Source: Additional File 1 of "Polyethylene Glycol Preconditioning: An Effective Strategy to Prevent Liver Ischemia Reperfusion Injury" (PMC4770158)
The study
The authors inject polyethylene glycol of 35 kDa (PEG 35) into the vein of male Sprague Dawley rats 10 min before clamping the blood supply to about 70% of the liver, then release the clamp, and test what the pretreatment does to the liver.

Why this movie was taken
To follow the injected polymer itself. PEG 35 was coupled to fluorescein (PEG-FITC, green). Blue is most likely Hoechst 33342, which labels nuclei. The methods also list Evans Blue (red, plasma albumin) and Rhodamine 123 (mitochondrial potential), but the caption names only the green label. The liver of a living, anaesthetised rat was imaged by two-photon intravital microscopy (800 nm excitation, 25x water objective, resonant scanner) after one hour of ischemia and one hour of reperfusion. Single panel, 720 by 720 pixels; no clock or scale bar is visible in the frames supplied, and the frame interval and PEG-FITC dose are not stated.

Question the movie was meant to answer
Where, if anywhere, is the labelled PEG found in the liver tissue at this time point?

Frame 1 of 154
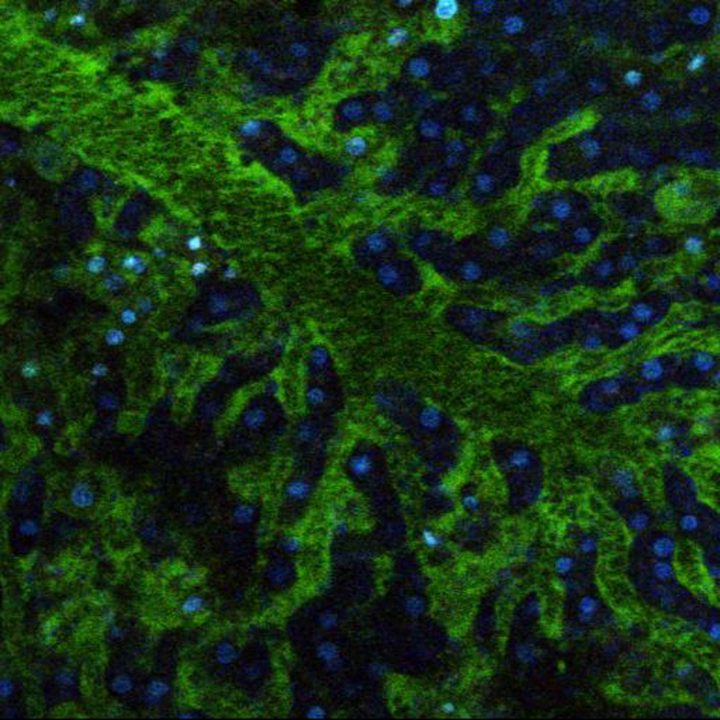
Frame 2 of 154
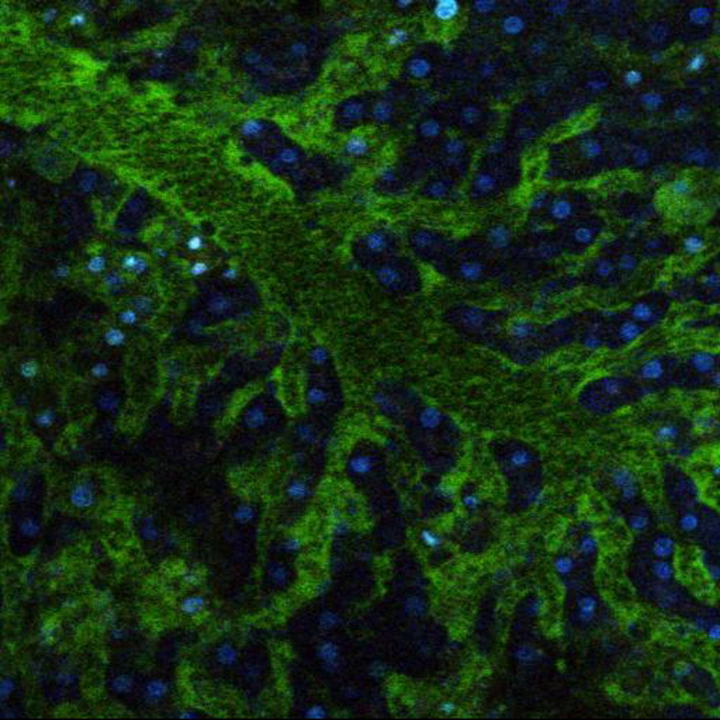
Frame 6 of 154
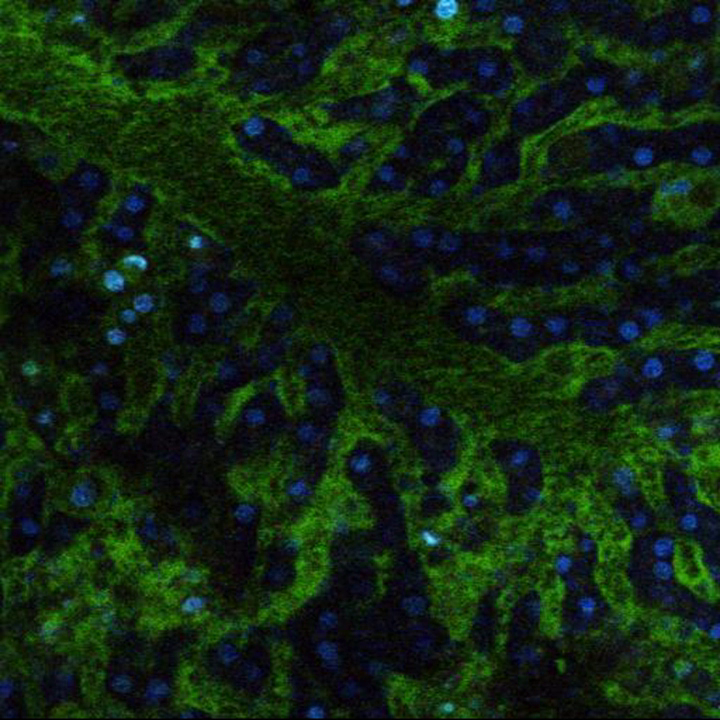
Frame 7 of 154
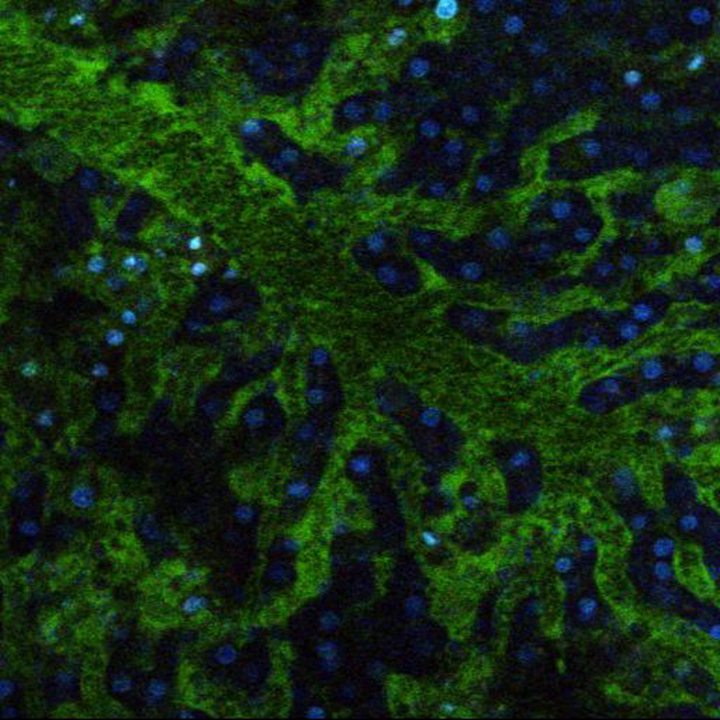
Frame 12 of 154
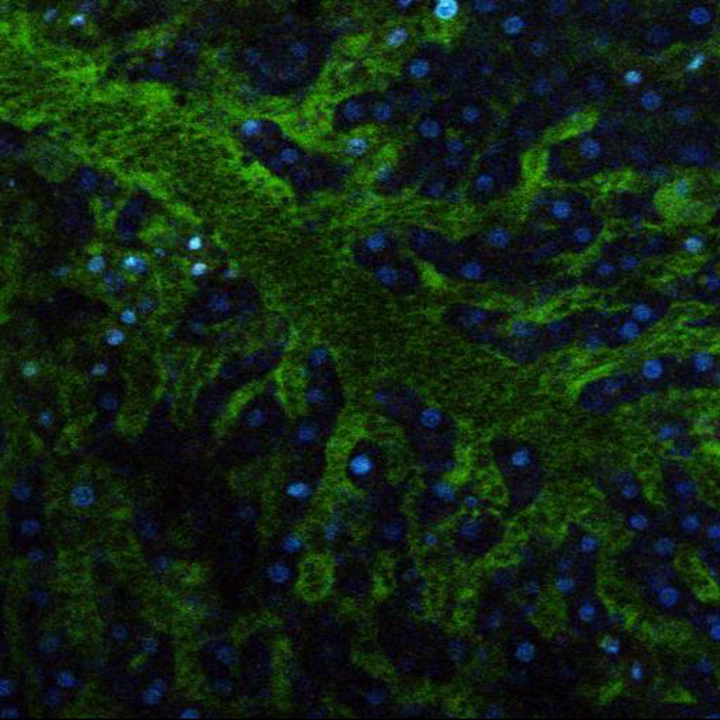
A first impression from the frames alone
A large share of PEG-FITC is fixed in granular patches that do not move with the blood. Seen: the grain of these patches is the same from frame 1 to 64 and returns after each depth shift, while label in the venule and nearby sinusoids reshuffles between images. Known: some sinusoids fail to reperfuse after hepatic ischemia, and injured tissue can leak. Inference: one signal hides two pools, circulating polymer and immobile polymer. The fixed pool could be stagnant blood, leaked polymer, uptake by cells, or autofluorescence of injured cells. If it is polymer, PEG injected before the clamp may be trapped in damaged territory.

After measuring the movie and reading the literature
Over a third of green liver area stands still
In one field of one rat liver an hour after its blood supply returned, about 38% of the area bright in the polymer's green colour shows no sign of moving blood cells, and three rounded, nucleus-bearing profiles look green inside, so "in the vascular bed" may not describe all of the signal.

First, what cannot be tested: there is no second tracer, no PEG-free liver, no death dye, no sham and no other movie. The cause of the finding is therefore inferred throughout, from one field in one animal.

The authors say the polymer is in the vascular bed. The first reader saw two pools, one moving with blood and one fixed. The difference in motion is real.

The file is a loop of 39 distinct images, all in frames 1-64; I used the 28 at the resting depth. Red cells cast moving shadows in labelled plasma, so flowing vessels flicker more than photon noise allows. The venule and most sinusoids flicker at 5 to 8.5 times the noise floor, one left sinusoid at only 2.6. Five of seven hazy patch areas, of overlapping brightness, stay at 1.1 to 1.5; one is intermediate and one flows. Synthetic shadows as strong as those in flowing vessels raised the patches to about 6, so ordinary traffic would have been seen; very weak motion would not. About 38% of bright green area is static, 30-55% depending on threshold. Texture is also steadier in patches, but this test is inflated by fixed edges and I give it less weight.

What are the patches? Static green area holds about five times the nuclei of flowing lumen but less than half those of dark hepatocyte plates. That suits neither clean vessel nor solidly flooded hepatocytes, and points to a mixture. With nuclei masked, static area carries slightly more blue and red at matched green, which fits either tissue mixed with label or some autofluorescence.

I picked four rounded green profiles with nuclei. One is clear and stays green across all eight depth shifts; two are weak; one fails. An automatic search found 2 of 134 nuclei with wholly green, static surroundings, and neither was among my four. So green-filled cells are a lead. Calling them injured hepatocytes is inference; nuclei in patches showed no significant change in size or brightness.

My best reading is stagnant or leaked label with debris and a few damaged cells. Stagnant blood alone, slow cell-free plasma and autofluorescence all survive in part.

None of the five source figures shows PEG-FITC. The nearest paper, from the sister cold-storage study, found no significant PEG-FITC in sinusoids, hepatocytes or membranes after washout. Unperfused sinusoids after warm ischemia are known, about 29% in one mouse study. What is left as new is modest: in this movie the phrase 'vascular bed' covers a large green share with no visible blood traffic. A post-reperfusion second tracer, a death dye and a PEG-free ischemic liver would decide it.

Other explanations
1. Stagnant blood in unperfused sinusoids only, about 15-20%. For: perfusion failure is known after liver ischemia; nuclear density in static green (1.3-1.9 per 10,000 px) is less than half that of dark plates (3.8-4.9), so patches are not simply flooded hepatocytes. Against: static green holds about five times the nuclei of flowing lumen (0.2-0.4), and one clear green cell. Trapped leukocytes or lining cells could supply those nuclei.

2. Cell-poor plasma still flowing or exchanging, about 10%. For: the flicker test cannot see it. Against: fixed internal grain; this would make the patches perfused debris.

3. Autofluorescence or bleed-through of injured tissue as main source, about 10-15%. For: no PEG-free movie; more blue and red at matched green. Against: excess is small, hue is close to plasma (R/G 0.40-0.44 in patches against 0.37-0.45). Display mixing and video compression weaken the test.

4. Uptake by macrophages or leukocytes, about 5%: untested; green is diffuse rather than punctate, but compact bright nuclei lie in the cluster.

5. Repeated frames, compression or loss of focus: excluded as the main cause, since distinct images were used, injected motion is detected, and neighbouring vessels flicker in the same images.

6. Rhodamine 123 as the green source: unlikely, since it should fill healthy hepatocytes (Fig. 2b), which are dark here.

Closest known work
Nearest: PMC4620277 (opened), the sister study with PEG-FITC and the same kind of microscope. Fatty rat livers after 24 h cold storage and washout showed no significant PEG fluorescence in sinusoids, in hepatocytes or on membranes. Same label and organ; differs in cold storage, washout and absence of living circulation; result is the opposite.

PMC9808741 (opened): mouse warm ischemia-reperfusion, intravital, about 29% of sinusoids not perfused. Same kind of static territory; no PEG.

PMC5770890 (opened): mouse 60 min liver ischemia; congestion and necrosis, mainly later. No tracer retention in the passages read.

PMC6115735 (opened): impermeant DNA dye enters hepatocytes after acetaminophen; different injury, small dye.

PMC13510749 (opened): hepatocyte membrane rupture in liver ischemia-reperfusion; no polymer tracking in passages read.

PMC10237479 (opened): slowed liver plasma flow after kidney ischemia.

Left as new: green PEG-FITC-channel signal in warm-reperfused liver divides into flickering and non-flickering parts, with the latter about a third or more of bright area in one field.

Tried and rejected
My first estimate that patches hold about ten times the nuclei of flowing lumen (8.2 against 0.7) used unequal counting rules. With one rule for all it is about five times (1.3-1.9 against 0.2-0.4) and below dark plates (3.8-4.9). Withdrawn.

My first claim of four green-filled cells: narrowed to 3 of 4, only one clear. Automatic ring search: 2 of 134, not the same cells.

The first blue excess (14-16 against 8-12) was partly nuclei; masked values are 11.6-14.2 against 7.9-11.7.

Texture correlation as sole proof: rejected. Bleaching as an exchange test: uninformative, because the early drop is a top-to-bottom gradient and the static/flow ratio has no trend, 1.01-1.10. Nuclear shrinkage: none found. Periodic scanner pattern in the venule: none found.

Ten searches used; an eleventh was refused. None returned another study of PEG-FITC in warm-ischemic liver.

